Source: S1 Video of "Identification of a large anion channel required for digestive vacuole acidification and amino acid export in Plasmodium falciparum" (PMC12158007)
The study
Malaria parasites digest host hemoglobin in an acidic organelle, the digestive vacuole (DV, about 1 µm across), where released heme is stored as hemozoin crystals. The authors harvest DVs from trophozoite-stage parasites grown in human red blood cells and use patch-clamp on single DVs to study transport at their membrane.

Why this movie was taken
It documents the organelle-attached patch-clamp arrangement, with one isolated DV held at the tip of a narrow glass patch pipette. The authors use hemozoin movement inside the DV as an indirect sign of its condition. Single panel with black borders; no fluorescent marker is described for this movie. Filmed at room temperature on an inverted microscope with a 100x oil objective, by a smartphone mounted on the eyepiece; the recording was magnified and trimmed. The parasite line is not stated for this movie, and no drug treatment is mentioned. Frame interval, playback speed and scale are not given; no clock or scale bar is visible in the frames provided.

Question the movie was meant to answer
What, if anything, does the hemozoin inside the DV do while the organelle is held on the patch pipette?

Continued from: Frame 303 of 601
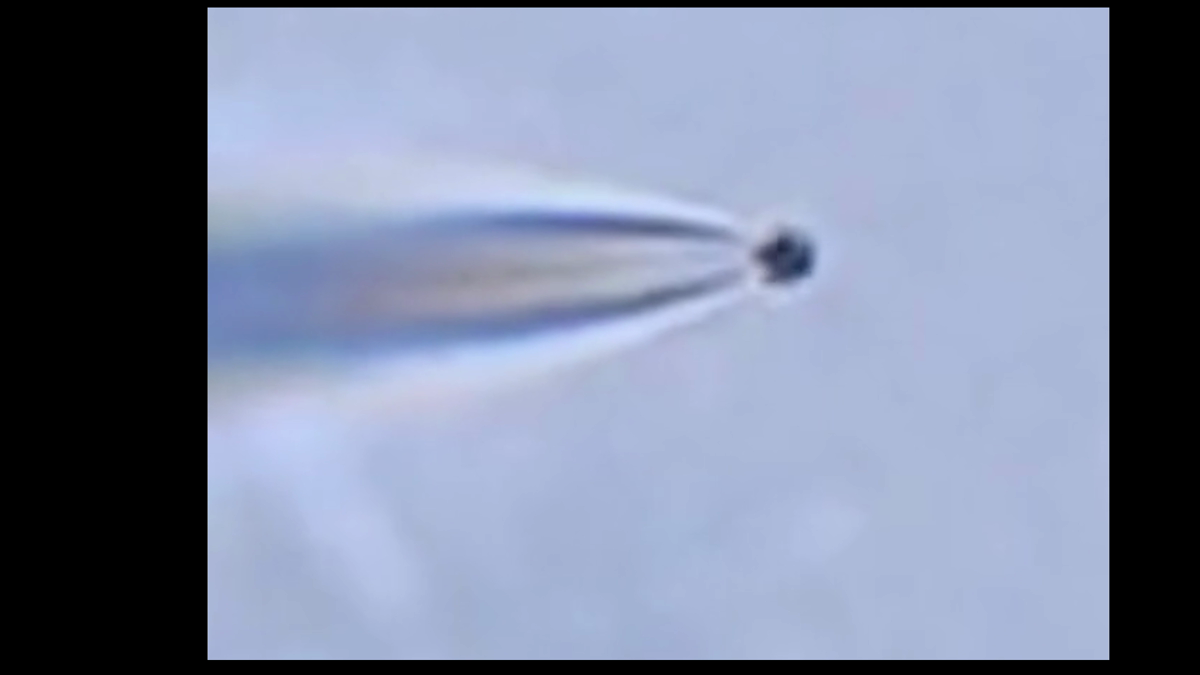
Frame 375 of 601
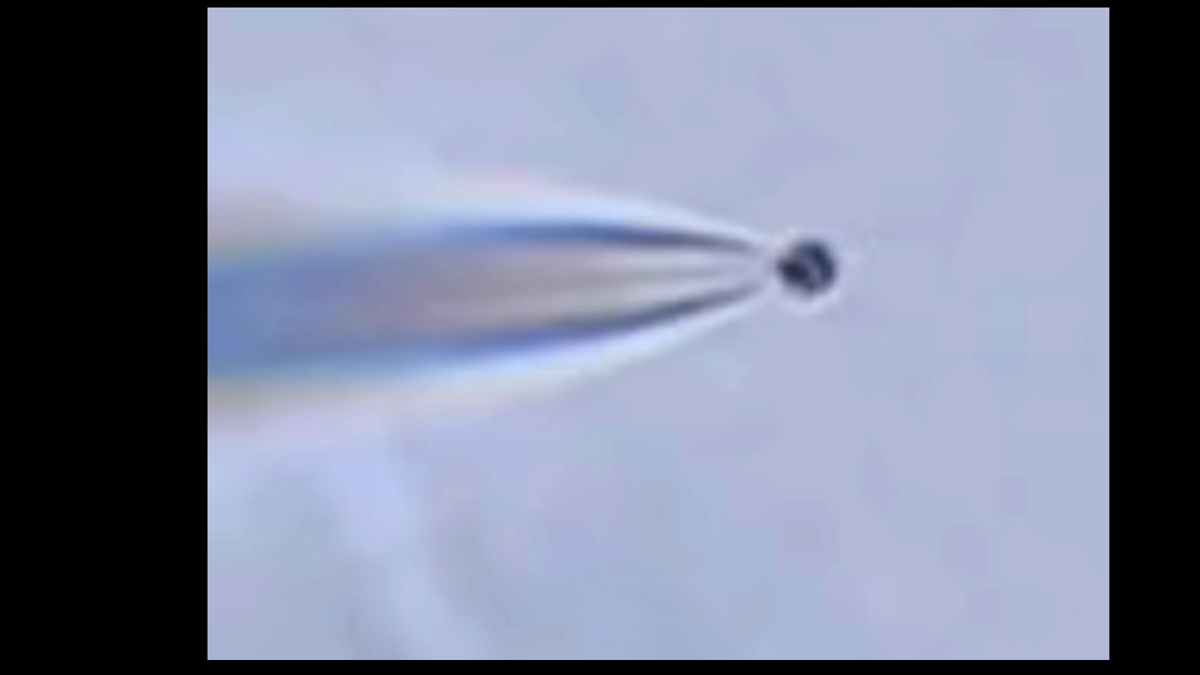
The hemozoin stays mobile and passes again through dense and open arrangements, so the vacuole's contents show no sign of settling into a fixed packing. Pigment first heaps toward one flank, leaving the opposite flank pale. A bright gap then opens in the far half and lasts about ten frames, slowly changing shape from a spot to a slit. Pigment next forms a knob at the glass with a small gap beside it, packs into a dense body, and breaks briefly into lobes. The interior turns grayer, with pigment in the taper, before an oblique pale slit separates a clump near the glass from a curved band along the far membrane.

The pale-flank, bright-gap and gray states all occur while the pipette's inner line is visible, so focus alone does not explain their difference. The slow change of the gap is probably crystals hindering one another, seen here without the overlap that hides movement in dense phases. The gray phase probably reflects less crystal overlap in projection, or crystals turned to a thinner profile, rather than pigment loss. The final split recalls the two clumps seen early on, as expected if crystals keep revisiting similar arrangements, though rolling could contribute. The vacuole remains attached and similar in size.

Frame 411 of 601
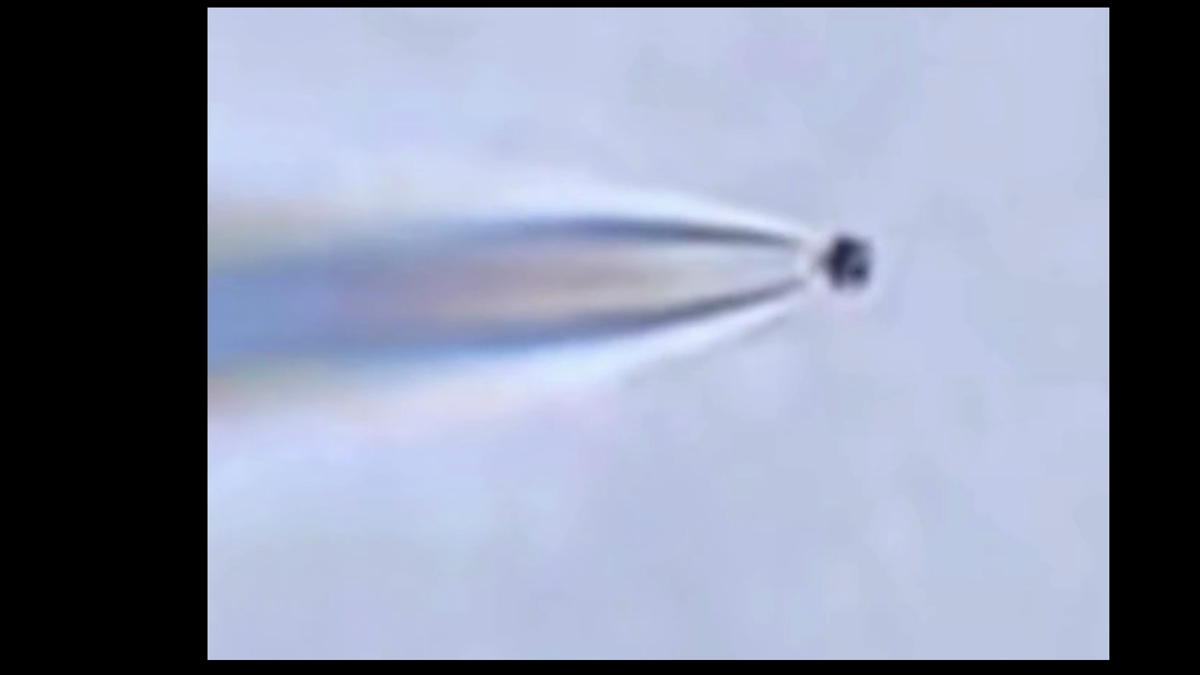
The crystals pack together and separate twice while the vacuole stays on the pipette, so the hemozoin is still mobile. The oblique slit first breaks into small pale gaps, with pigment concentrated on the far side. These gaps close until the vacuole looks almost uniformly dense. The mass then opens into angular lobes, and a new slit appears with a bright notch on one flank. The crystals pack into a second dense body before reopening with the small pale spots that remain in the far half at the end.

The dense and reopened states all occur while the pipette's inner line is faint and its walls similarly sharp, so a focus change explains them poorly. Rolling could still contribute, especially because the two slits look alike. The return of a similar split may mean that a few crystals are loosely associated, or that crowding allows only a limited set of arrangements.

The vacuole follows the pipette as it shifts, without visible pigment loss or clear swelling. This supports firm mechanical attachment, but says nothing about the electrical seal.

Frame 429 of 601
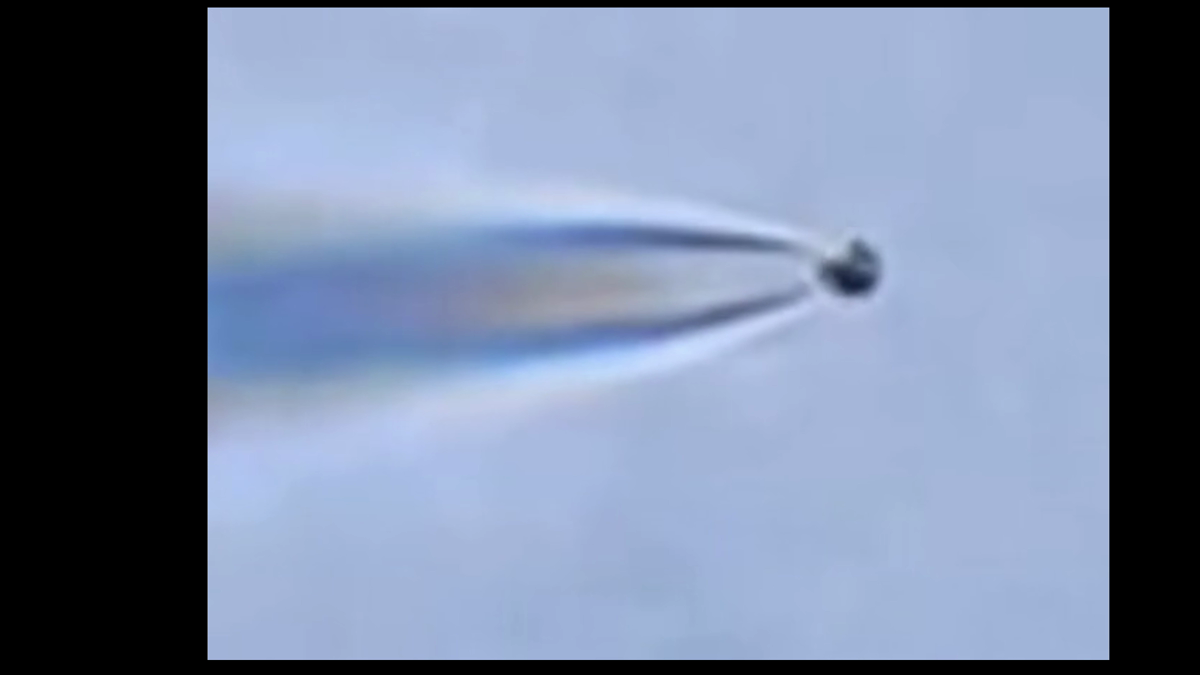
The hemozoin goes through another cycle of packing and loosening, and the main gap moves from the far half of the vacuole to a flank near the glass. The pale spots first persist in the far half, then shift toward the pipette as pigment reaches into the taper. The crystals close into a nearly uniform dense body, broken only by brief small flecks. In the last step a notch opens on one flank, leaving pigment heaped on the opposite side with an arm curving along the far membrane.

The notch probably marks fluid lumen that crystals have just left. However, the membrane itself is not resolved, so a local change in its shape cannot be ruled out. The pipette walls look slightly crisper at the end, which may sharpen the notch but would not by itself shift pigment to one side. Rolling could still contribute. The vacuole stays attached, with no visible pigment loss, so its contents remain mobile and contained.

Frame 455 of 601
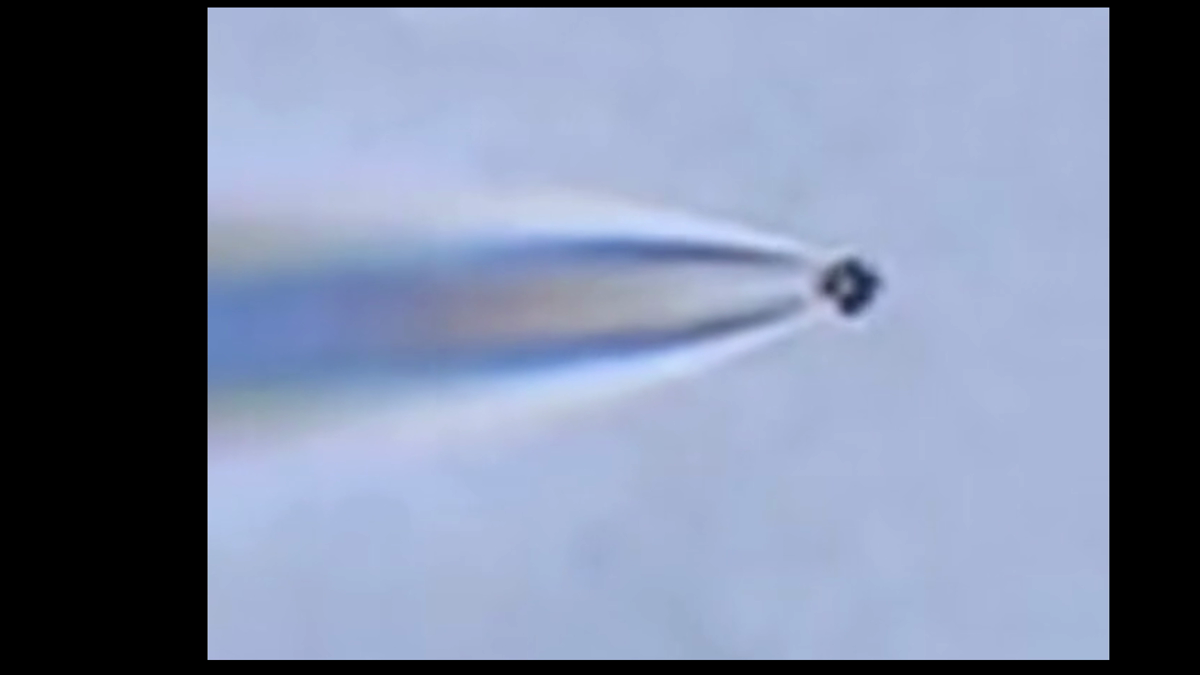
The crystals turn over quickly, and twice gather into a ring around a pale center, so the hemozoin is still mobile late in the recording. The flank notch first lingers with pigment heaped opposite it, then gives way to a pale spot nearer the middle. The interior darkens, reopens as a clear ring, splits into lobes separated by pale slits, and ends as a ring again, with its gap nearer the glass.

The pipette walls stay about equally sharp as the dense body becomes a ring, which favors real movement there, though they soften slightly by the end and rolling could still contribute. The ring's repeated return suggests that crowding in so small a lumen, or loose association between crystals, favors a few arrangements. Its center looks at least as bright as the surrounding medium, so refraction by crystal facets probably adds to it, and its size is a poor measure of fluid space. The vacuole remains attached and similar in size, with no visible pigment loss.

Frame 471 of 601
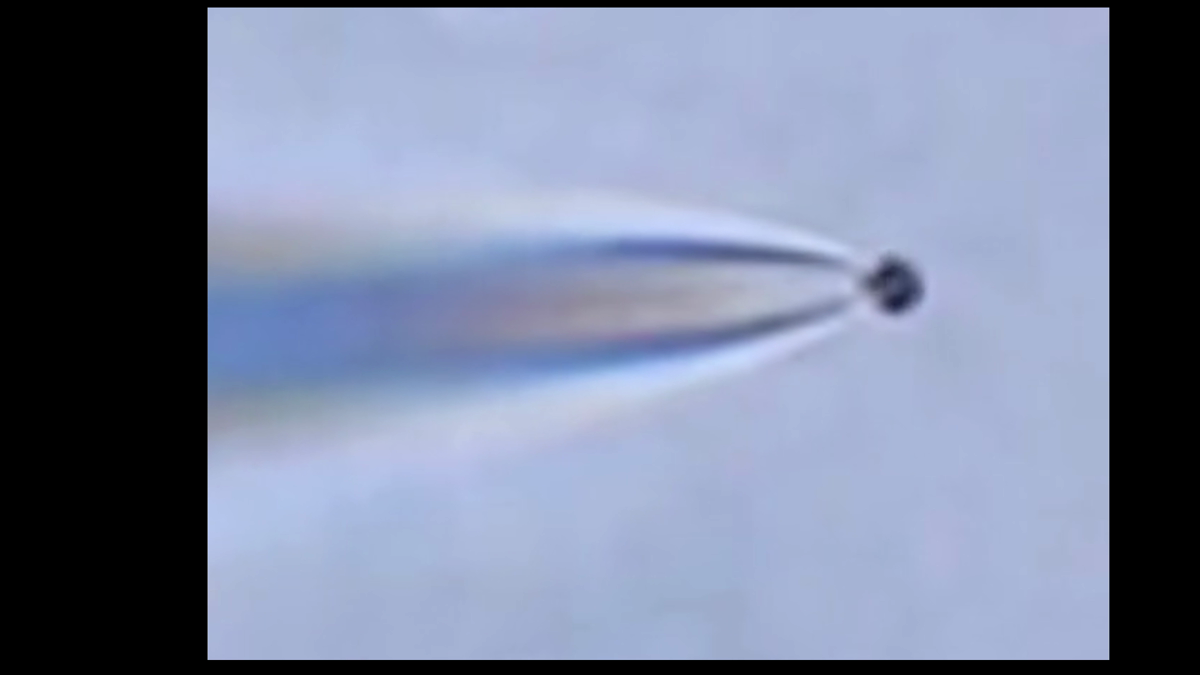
The hemozoin goes through another round of opening and packing. The ring first breaks into lobes with most pigment on the far side, then largely fills around a small pale spot. A notch opens on one flank near the glass, with a dark arm reaching into the taper. That arrangement lasts only briefly: its pale gaps narrow, a small bright-centered ring replaces it, and the body ends dense with only faint flecks. The crystals keep exchanging positions or orientations at about their usual pace, so crowding does not hold them in any one of these arrangements for long.

The pipette and vacuole shift together in one main direction, while the pigment pattern opens and closes repeatedly, so passive carriage with the pipette does not explain the rearrangement. The pipette's inner line fades as the last ring appears and fills, so focus may contribute there, and rolling remains possible. No pigment visibly escapes and the vacuole's size holds, so its contents remain mobile and contained.

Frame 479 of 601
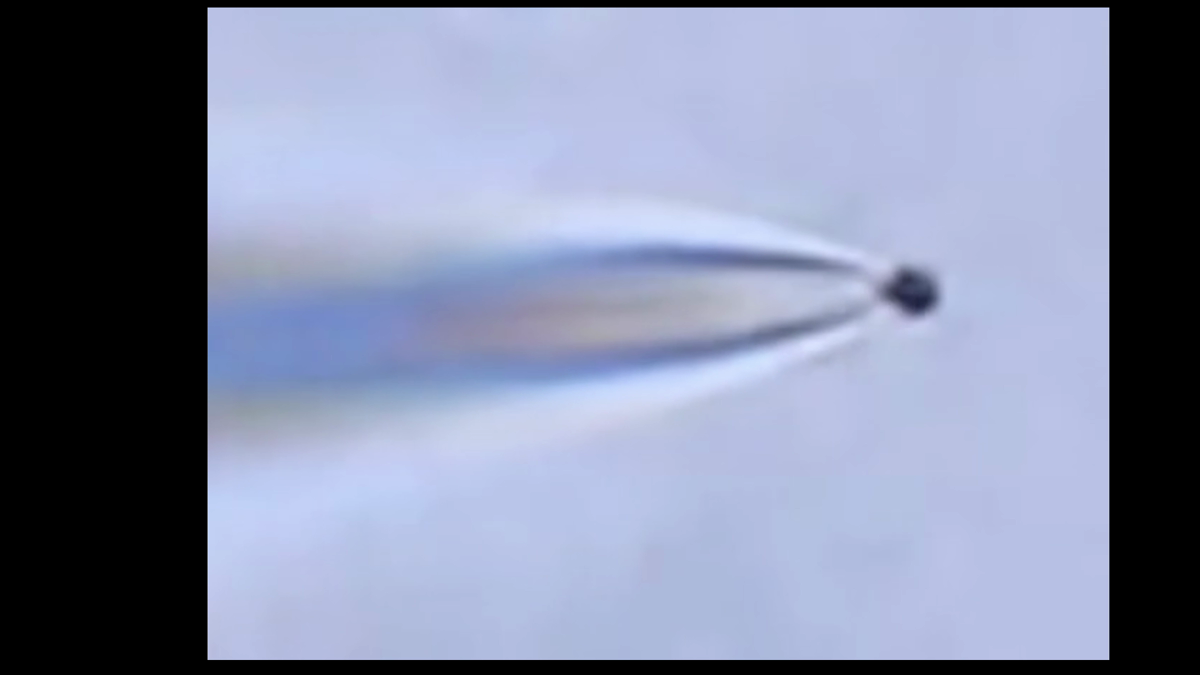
The crystals repack toward the glass, so the dense vacuole becomes tapered again while its hemozoin stays mobile. The small pale flecks first give way to a pale gap on one flank of the pipette-facing half. Pigment then projects into the taper as a distinct dark arm, with pale shoulders beside it and a dense mass behind. The arm's base quickly broadens, and by the end the shoulders have mostly filled, leaving a compact, tapered body.

Probably one or a few crystals swing into the narrow end and neighbors then crowd in behind them, much as when the earlier strand broadened at its base. The pipette walls stay similarly sharp as the shoulders fill, so focus explains this poorly, although a flattened cluster rolling about the pipette axis could also look broader. Because the membrane is unresolved, the changing pigment outline need not mean the vacuole itself changes shape. It moves with the pipette, and no pigment visibly escapes.

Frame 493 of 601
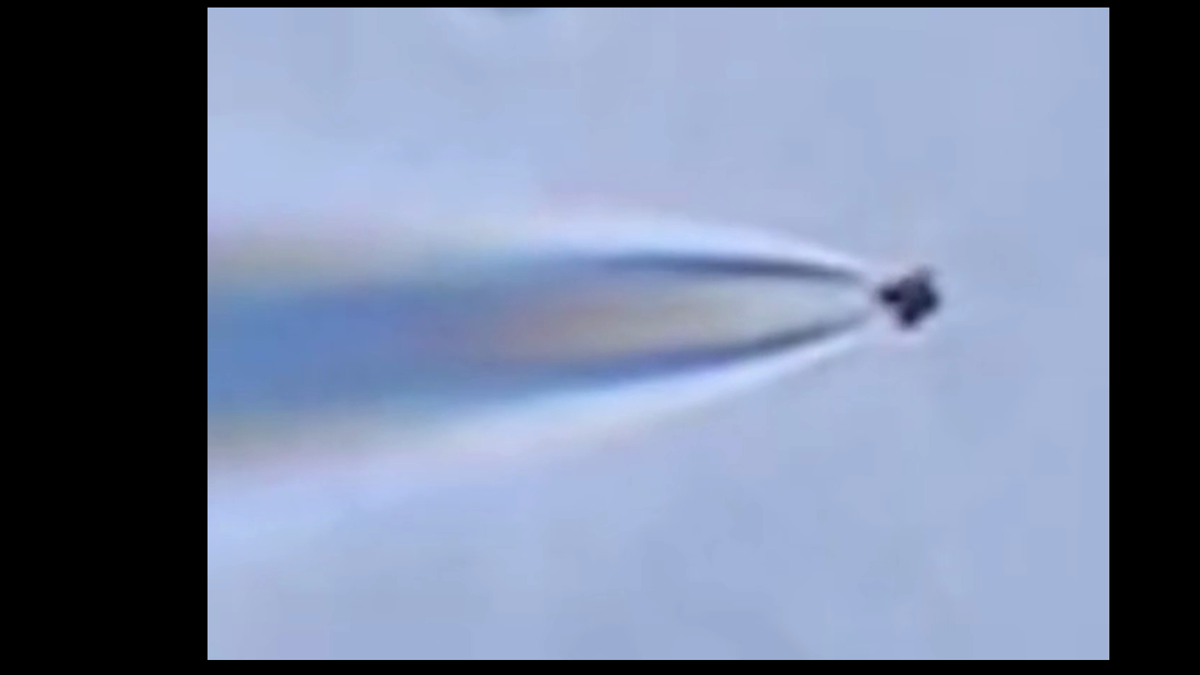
The hemozoin loosens from its compact, tapered state, slowly at first and then quickly. Pigment keeps an arm in the taper while the main mass shifts toward the far side and becomes dense again. Within a few frames it opens into a ring with a bright center, and almost at once this becomes an angular, lobed cluster with notches on its flanks and a dark arm toward the glass.

The pipette walls stay about equally sharp through the ring and its breakup, so crystals probably do change position or orientation, although a tumbling cluster or rolling vacuole could contribute. The angular outline fits hemozoin's known brick-like crystal form: a few crystals probably project outward, with fluid between them near the membrane. Crystals pushing the membrane outward is less certain, because that boundary is unresolved. No pigment visibly escapes and the vacuole stays on the pipette, so its crystals remain mobile and contained.

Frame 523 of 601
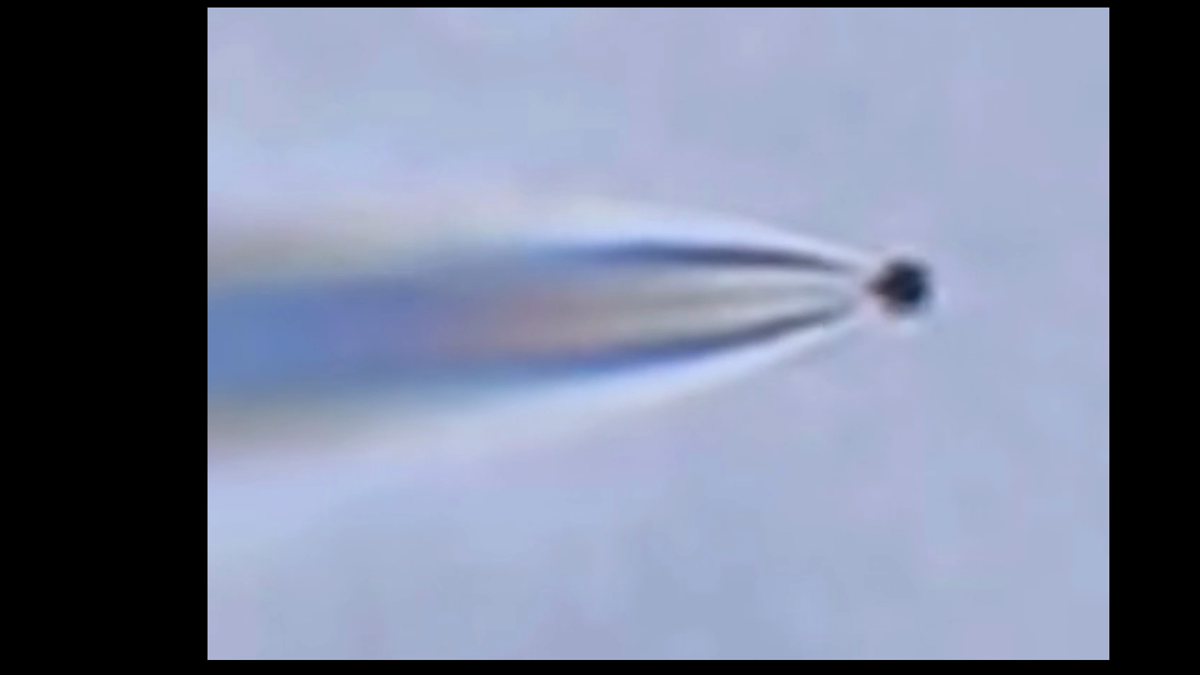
The crystals draw back into a compact body, open twice on the way, and end as a smooth, rounded mass tapering into the glass. The angular cluster first fills in. Pigment then splits around a pale notch on the far side, closes into a dense, tapered body, and reopens as small pale spots that spread between lobes before the last packing. The pipette walls soften as the first dense body appears, so focus may exaggerate that packing. They are sharp again in the last one, so focus alone does not set how packed the pigment looks, though rolling could contribute.

The projecting corners vanish quickly, so they were probably crystals briefly turned outward rather than a lasting deformation of the vacuole. The round final outline probably reflects crystals gathered within the enclosing membrane, their overlap hiding the gaps. Because earlier dense phases reopened, this one is not evidence of arrest. The vacuole shifts with the pipette at the end, and no pigment visibly escapes.

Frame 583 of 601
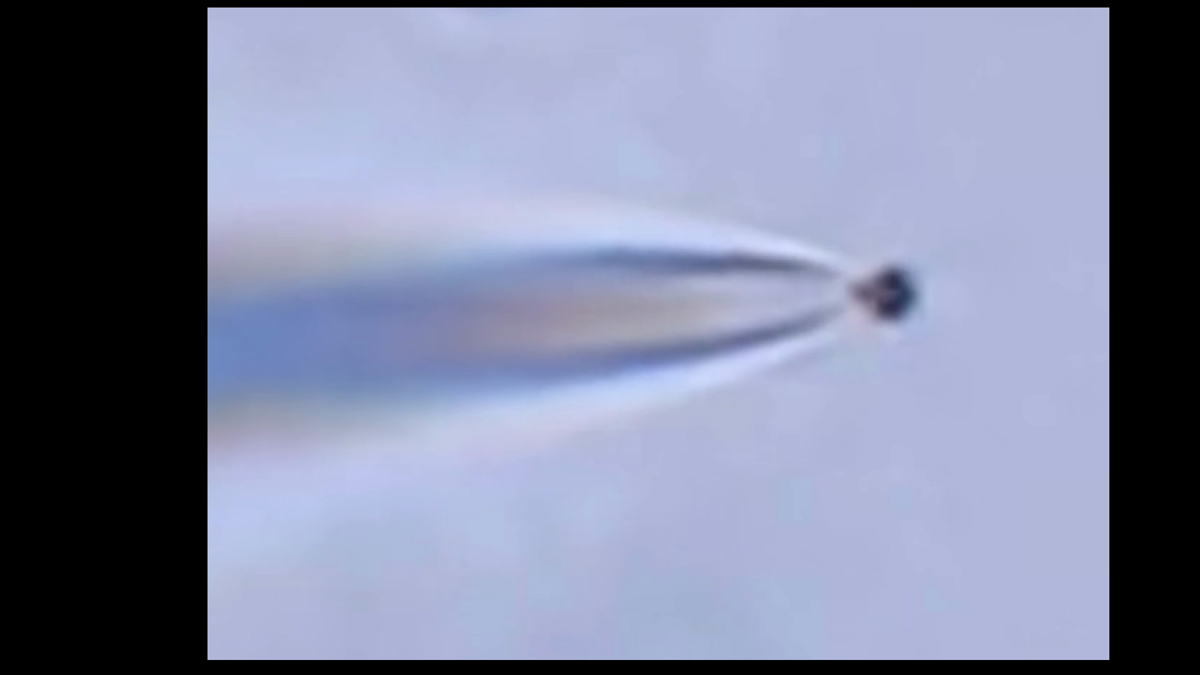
The hemozoin loosens again from its smooth, rounded packing, so that dense phase was not arrest, and the crystals are still mobile near the end of the recording. A pale gap opens in the pipette-facing half, and the pigment becomes an angular cluster with projecting corners. A small dark clump then stands apart from the main mass across a pale band on one flank, and soon rejoins it. The crystals round up densely, split around a bright slit, and end compact, with small pale spots and pigment back in the taper.

The separate clump is probably one crystal or a few, lying in fluid within the vacuole's usual outline rather than escaping. The pipette walls stay similarly sharp through the angular and split states but soften a little as the body rounds up, so focus may exaggerate that smoothness. The slit opens before they recover, so it is probably real. Rolling or a loosely associated, tumbling cluster could still contribute. The corners' return and loss fit crystals briefly turning outward, rather than lasting membrane deformation.

The vacuole follows the pipette without visible pigment loss or clear swelling. Its lumen therefore probably remains fluid and enclosed, though mobility alone reveals neither its pH nor what drives the crystals.

